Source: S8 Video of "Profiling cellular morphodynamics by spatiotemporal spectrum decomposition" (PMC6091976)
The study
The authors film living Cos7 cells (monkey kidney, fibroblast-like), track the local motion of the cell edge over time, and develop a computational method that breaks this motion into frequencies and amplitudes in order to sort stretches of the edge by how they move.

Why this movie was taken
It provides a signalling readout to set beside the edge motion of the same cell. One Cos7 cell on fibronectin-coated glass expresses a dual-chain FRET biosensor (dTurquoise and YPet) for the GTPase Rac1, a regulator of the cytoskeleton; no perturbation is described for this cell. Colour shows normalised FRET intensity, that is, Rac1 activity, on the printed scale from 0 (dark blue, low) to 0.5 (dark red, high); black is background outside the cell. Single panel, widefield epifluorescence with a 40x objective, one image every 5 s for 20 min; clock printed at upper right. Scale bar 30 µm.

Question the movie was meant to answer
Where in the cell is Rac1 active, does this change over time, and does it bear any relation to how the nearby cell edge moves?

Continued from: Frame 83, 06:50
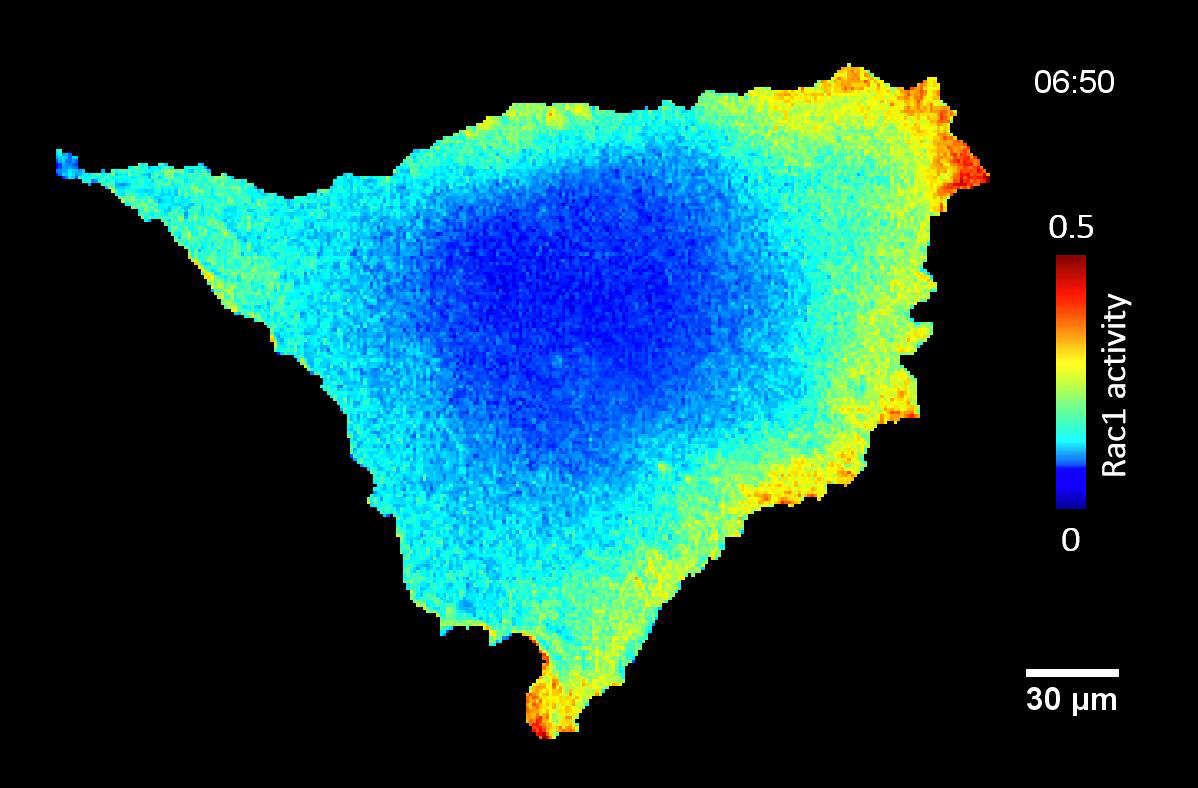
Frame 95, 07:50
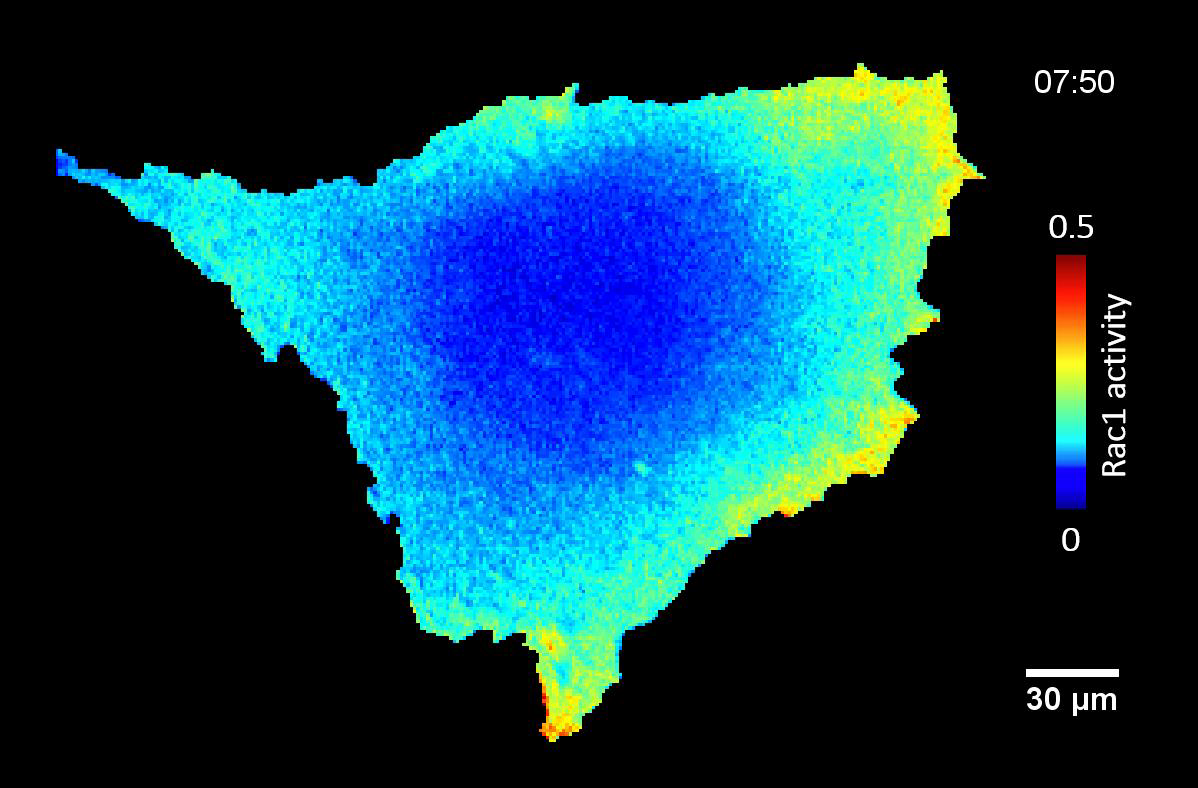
The cell turns its lateral spread of protrusion back toward the broad-side active tip. From about 07:00, the margin between this tip and the highly active patch advances several micrometres, filling its step into a nearly straight slope by 07:20–07:30. Its band stays more active than neighbouring stretches, consistent with Rac1-driven Arp2/3 pushing. On the tip's other side, less active margin withdraws into a hollow, leaving a tooth probably held by adhesion.

The extension toward the bottom corner was short-lived: this edge draws into a concave arc and, by 07:50, its band is weaker. The bottom process loses its blunt lobe and becomes a straighter taper although its rim remains active, so contraction probably outweighs pushing there. At the far corner, the hollow between upper lobe and spur fills by 07:20 but reopens by 07:50, leaving the spur thin again, probably because contraction pulls back around an adhered tip; the margin below the spur advances.

Even the low-activity body dims at 07:40 after a cell-wide rise at 07:30, so drift may explain much of the far corner's lower reading.

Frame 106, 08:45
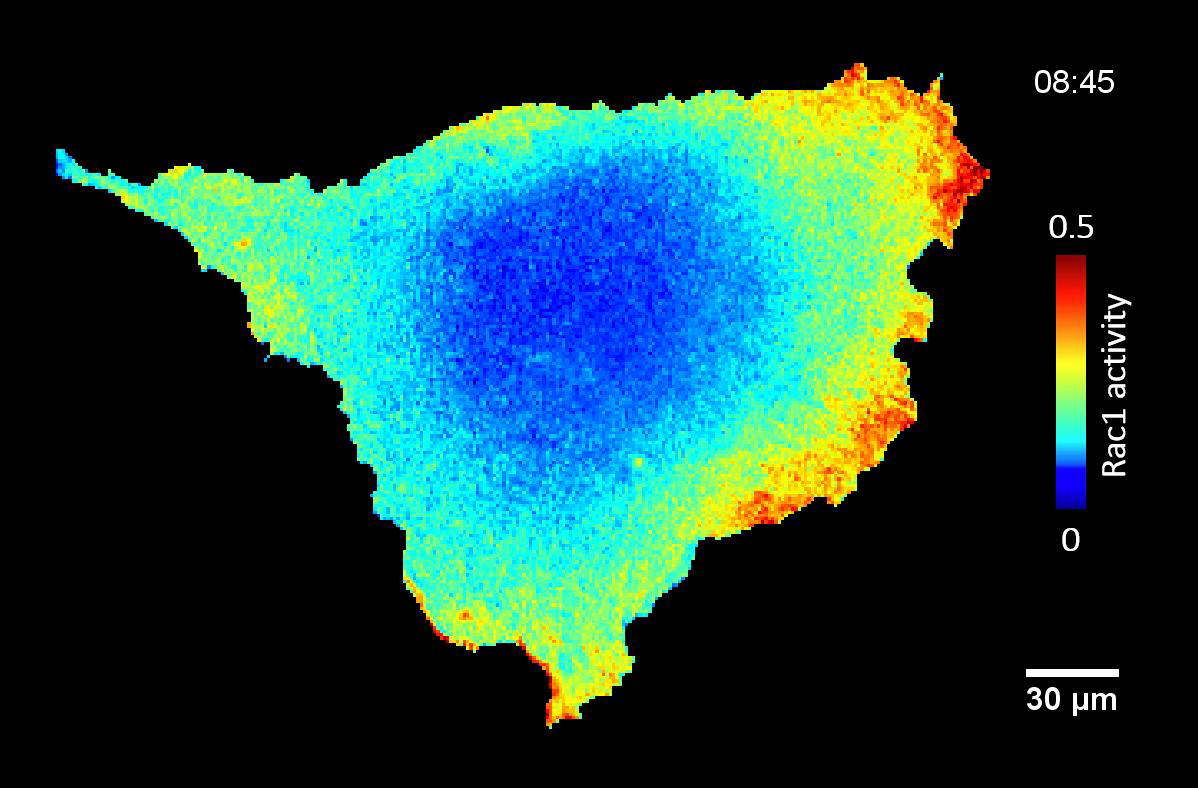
The cell focuses protrusion on the lower lobe of its far corner. The thin spur there broadens into a blunt lobe, and its Rac1 activity starts climbing by 08:25, while the broad-side patch is still dim, so drift alone cannot explain it. By 08:45 the lobe is the most active region, fitting local GEF loading and Arp2/3-driven widening. Just below it, the less active margin withdraws into a deeper hollow, and the neighbouring tooth becomes a blunt stub.

The broad-side patch behaves differently: its edge advances by about 4 µm up to 08:35, and its activity, measured against the cell average, is highest near 08:15, during that advance. The patch looks brightest only at 08:40–08:45, when the whole cell brightens and the edge is already withdrawing, so this late peak is not local loading. A cell-wide change, biological or drift, is the likelier source. The margin toward the bottom corner draws in, leaving a sharp step.

At the bottom process, the broad-side flank bulges slightly, while the opposite flank withdraws with a highly active rim. That repeated mismatch could reflect contraction overcoming pushing, or a ratio error at a moving thin edge.

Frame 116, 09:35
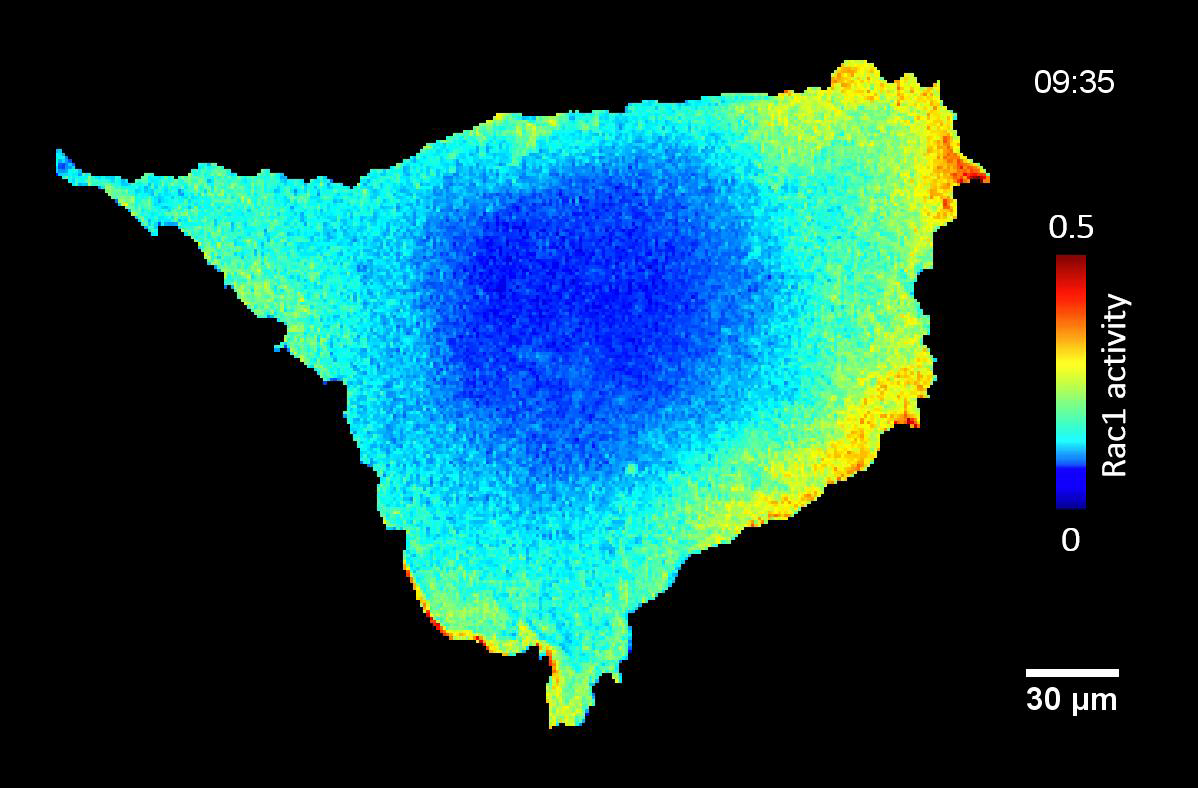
The cell levels much of its broad side while the whole-cell Rac1 readout falls. Between the far corner's lower lobe and the active tip, the notches around the tooth fill by up to about 10 µm, well under way by 09:10 and continuing to 09:35. The band behind them looks only moderately active, but against the falling cell average it rises by about a tenth as the notches fill, from 1.7 to 1.9 times. Modest Rac1-GTP, locally raised, is therefore probably enough for Arp2/3 pushing here. The sharp step toward the bottom corner also softens into a slope, while margin beside the active tip draws in, leaving it as a sharper point.

The far corner's lower lobe loses its underside and narrows to a still highly active spur, probably held by adhesion; its upper lobe rounds out. The bottom process loses its broad-side bulge and thins to a stalk as activity falls, and the bulge below the tapering process withdraws to a tooth, consistent with contraction outweighing pushing.

Because body and process also dim until 09:20, then partly recover, the peak at 08:45 probably contained a sizeable cell-wide component, biological or drift.

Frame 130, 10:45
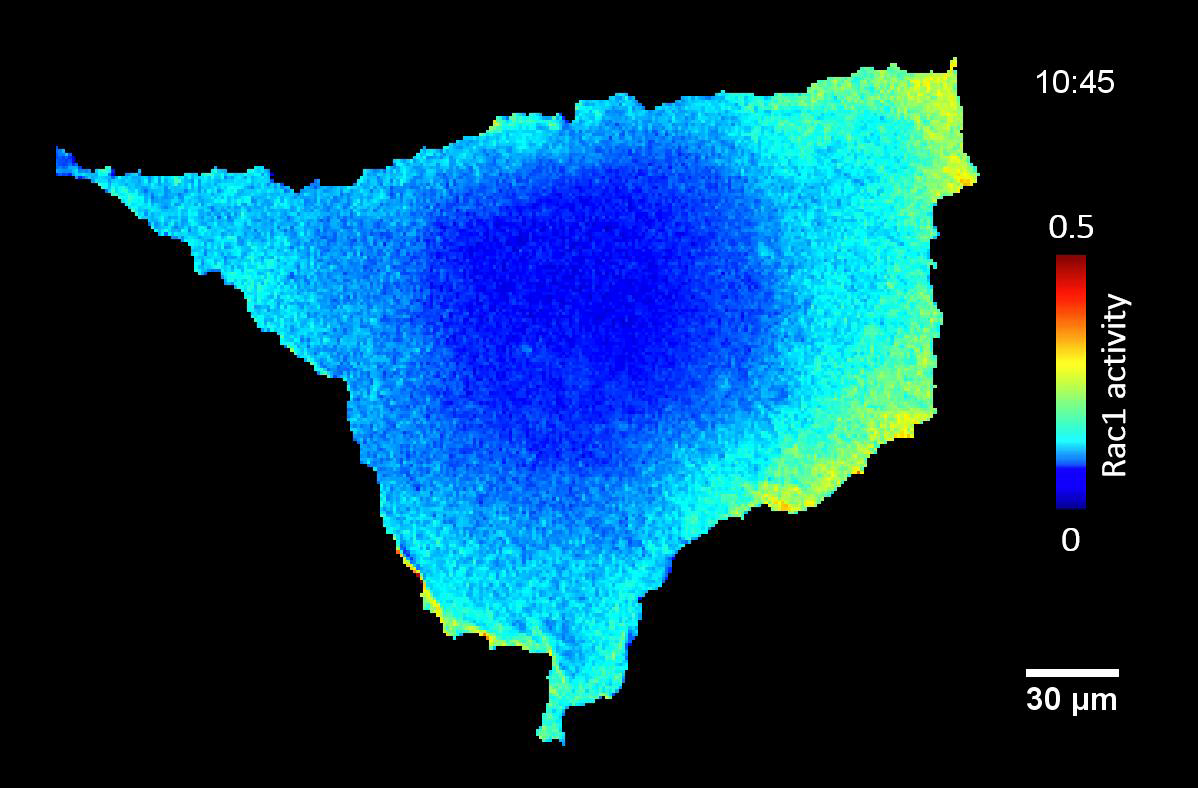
The cell squares off its far corner and broad side, while the most active part of the broad-side band moves toward the bottom corner. By 10:45 the hollow between the far corner's point and spur has filled to a nearly straight edge, and the margin below the spur, down to the active tip, has also straightened as the tip widens into a blunt corner. Arp2/3-driven filling between adhered points is probable.

Along the broad-side patch, the activity peak lies in a small lobe from 09:45, then a second peak about 20–25 µm nearer the bottom corner takes over between 10:10 and 10:35. This could be lateral spread of GEF loading or a separate site switching on. The less active margin just beyond withdraws several micrometres.

The bottom process fills its broad-side step while its tip thins to a thread, probably adhesion-held.

The dim reading at 10:45 is one low point in a whole-cell flicker of up to about a fifth between successive frames, shared by the body. That speed and uniformity suggest imaging rather than a lasting fall in Rac1-GTP; the polarity persists, making it firmer evidence than the absolute levels.

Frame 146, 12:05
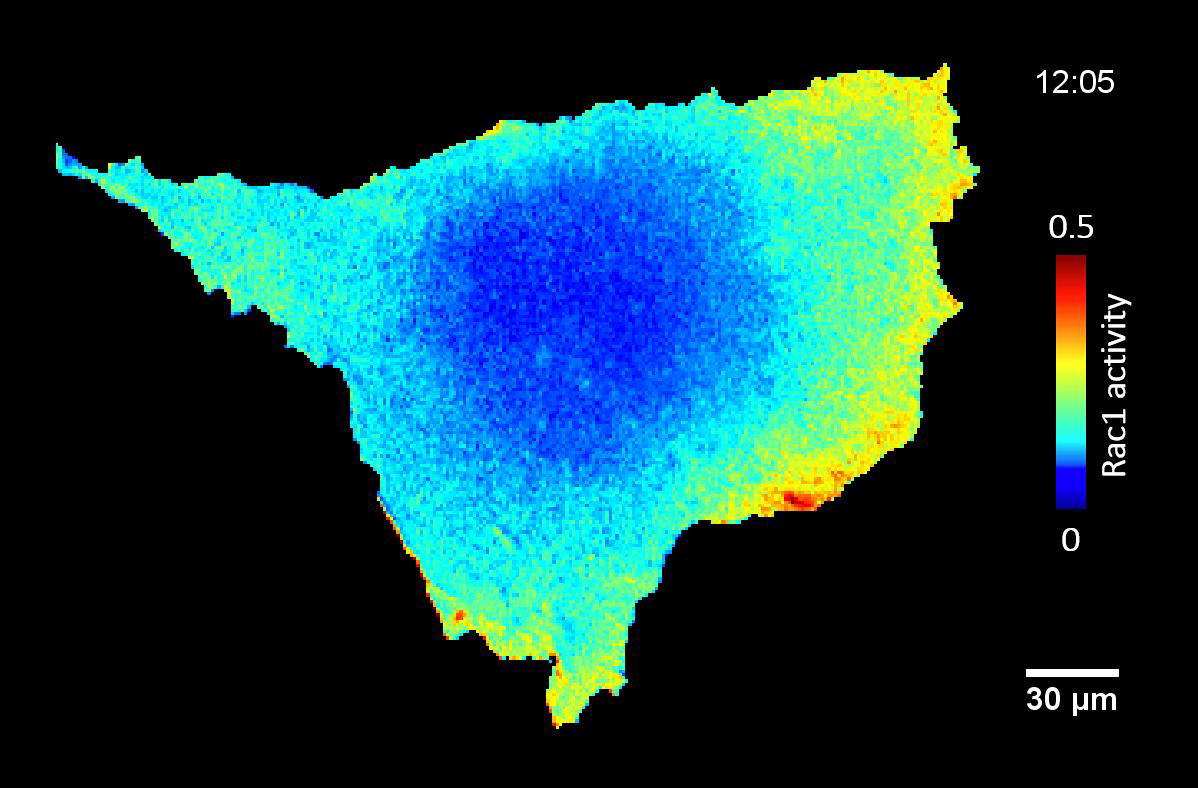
The cell raises its Rac1 readout for about a minute, most along the broad side, but little of its margin advances. From 11:00 to about 11:50 activity averages roughly a tenth above the preceding minute, with flicker, and then partly falls. The rise is nearly 20% along the broad side but about 6% at the far corner and in the body, so loading probably outpaces shut-off locally on top of a cell-wide change that may be drift. The active band reaches deeper inward.

Edge responses differ within this band. Below the far corner's spur, the straightened margin breaks up: by 11:25 a tooth stands out, lengthening to several micrometres, while the margin between it and the blunt corner withdraws despite high activity. Uneven adhesion and contraction probably limit Arp2/3 pushing there. The blunt corner's underside advances a few micrometres beside the patch, a better match. By 12:05 the patch holds a compact hotspot, perhaps a ruffle or local loading site, and another compact spot has formed behind the low-activity-side flank of the bottom process since about 11:25.

At the bottom process, the thread shortens and thickens, so any adhesion holding its tip was not permanent. The tapering process bulges on its lower side at moderate activity.

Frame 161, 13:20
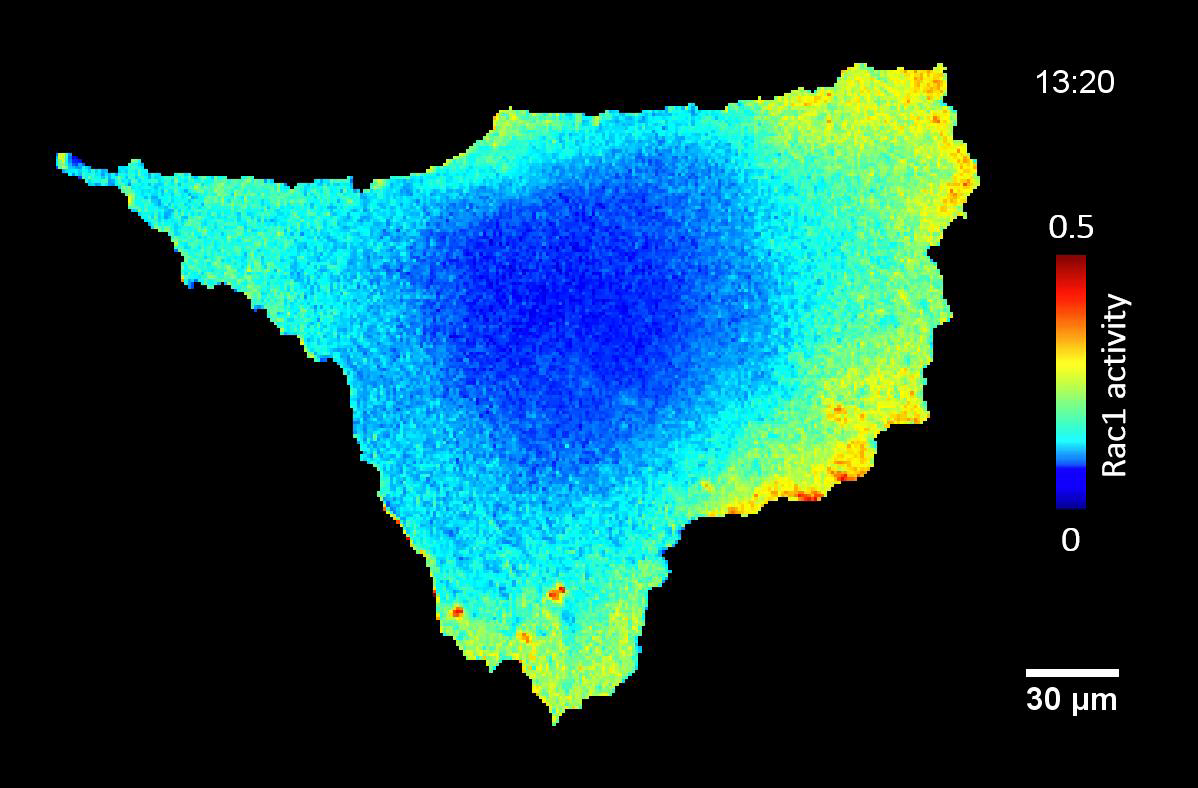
The cell moves protrusion into its bottom process and gives back ground beside the broad-side patch. From about 12:30 the cleft flanking the bottom process fills, mostly by 12:55, and its broad-side flank also advances several micrometres, turning the stalk into a broad wedge. A highly active rim borders the cleft beforehand, fitting Rac1-driven Arp2/3 filling, though the thin-edge reading is uncertain. Behind the margin, the compact spot on the low-activity-side flank persists throughout, and a second one gathers in the bottom process from about 13:00, becoming intense by 13:10. Both stay nearly in place for more than a minute in all, so each may be a small ruffle or a sensor-rich vesicle.

The blunt corner's underside reverses its earlier advance: a notch cuts in from 12:40 and deepens to several micrometres, while the margin beside it stays among the most active in the cell. Contraction or failed adhesion probably overcomes pushing there. The far corner's active spur instead broadens into a rounded lobe.

The tapering process spreads along its lower side at moderate activity. The opposite margin draws taut beside a growing shoulder. Whole-cell swings, including the 13:10 rise, could be drift.

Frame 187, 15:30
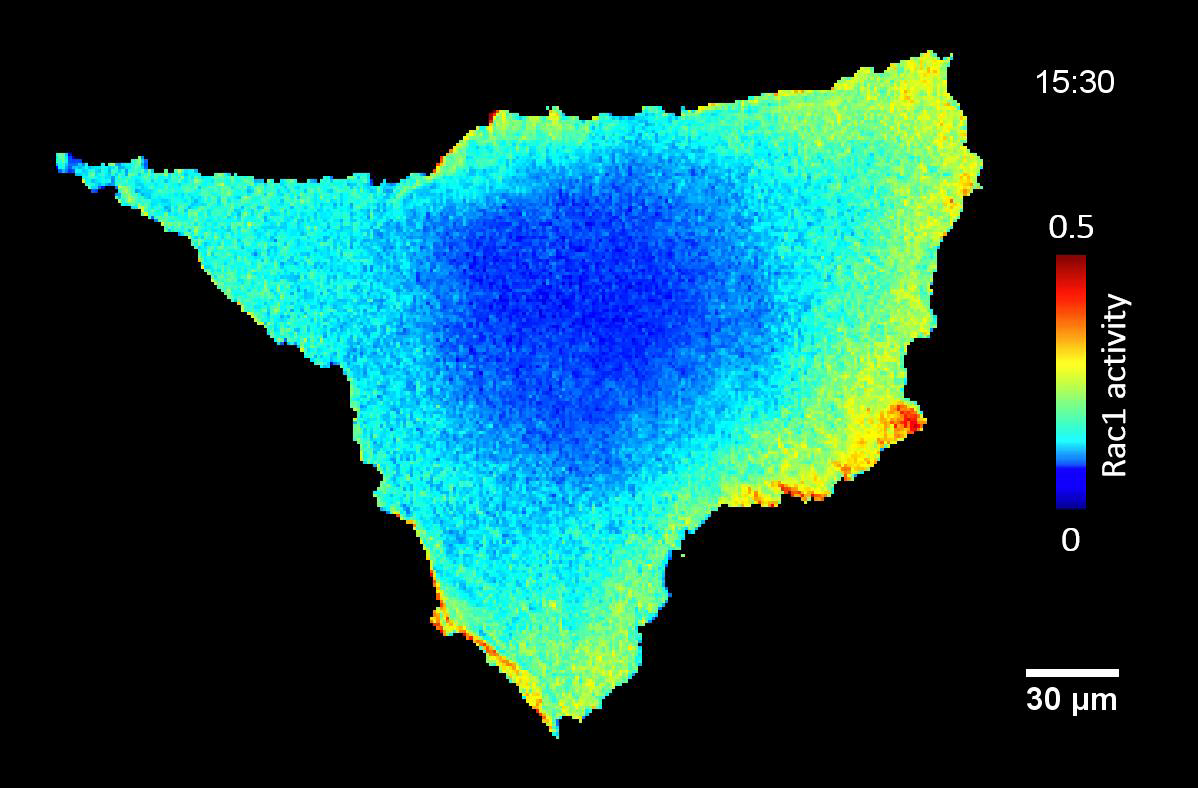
The cell draws in much of the broad side while keeping the blunt corner anchored and then reactivating it. The margin toward the far corner first straightens by 14:05, then retreats by up to about 10 µm just above the blunt corner, leaving a thin tip by 14:25. That tip hardly moves, so an adhesion probably holds it while contraction pulls its neighbours back. From 15:10 it thickens into a compact lobe with the highest Rac1 activity in the cell. This fits local GEF loading and Arp2/3-driven widening, and the underside notch also becomes a slope.

In the bottom process, the flank facing the low-activity side pulls nearly straight behind a highly active rim, the same ambiguous pairing as before. Its bright spots disappear after 14:05, as does one in the patch, so they were transient ruffles or vesicles, probably. The tapering process loses its recent lower bulge.

At the far corner, the upper lobe narrows to a point and the hollow beside it fills by 15:10. The abrupt whole-cell dip at 14:25 could be drift, but the lobe's later rise exceeds the general recovery.

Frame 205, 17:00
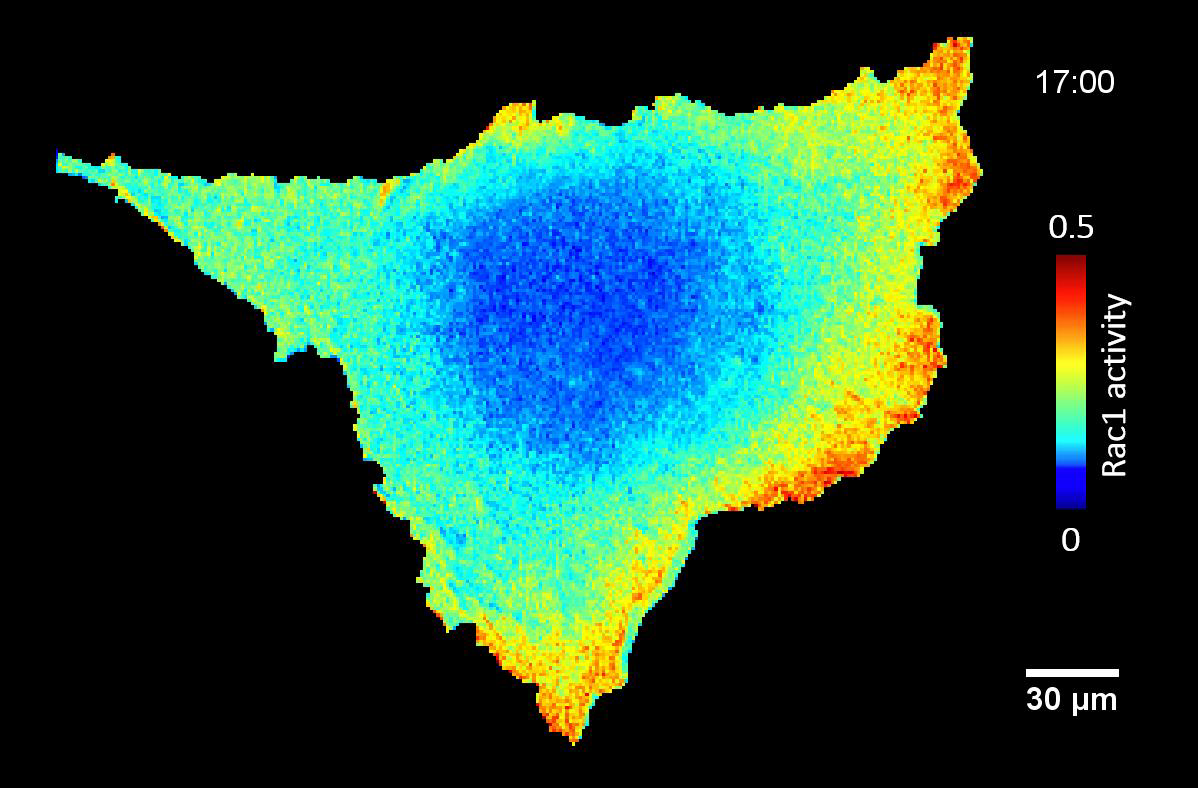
The cell fills the gap beside its anchored blunt corner and builds a new Rac1-active lobe there. The bay above the corner stays open until 16:15, partly fills by 16:30 and closes by about 16:45; relative to the cell average its activity climbs together with this advance of about 10 µm. This fits GEF loading and Arp2/3 filling between adhered points, although the corner's own hotspot had faded. Above the new lobe, less active margin withdraws, leaving a deep step.

At the far corner, the upper lobe extends about 10 µm as a thin spike, nearly complete by 15:50, and widens from 16:30. Its activity stays near twice the cell average throughout, so the brightening at 16:30, which the body shares, does not show that Rac1 rose to broaden it.

The whole cell meanwhile spreads slightly until 15:45, then loses about 2% of its area by 16:20, so several margins advance and retract together while the Rac1 readout is low. On the low-activity side, the shoulder begins a small active lobe after 16:45.

The bottom process fills the upper part of its broad-side flank, while its opposite flank loses the highly active rim and becomes ragged. A tooth remains below the tapering process, probably adhesion-held.

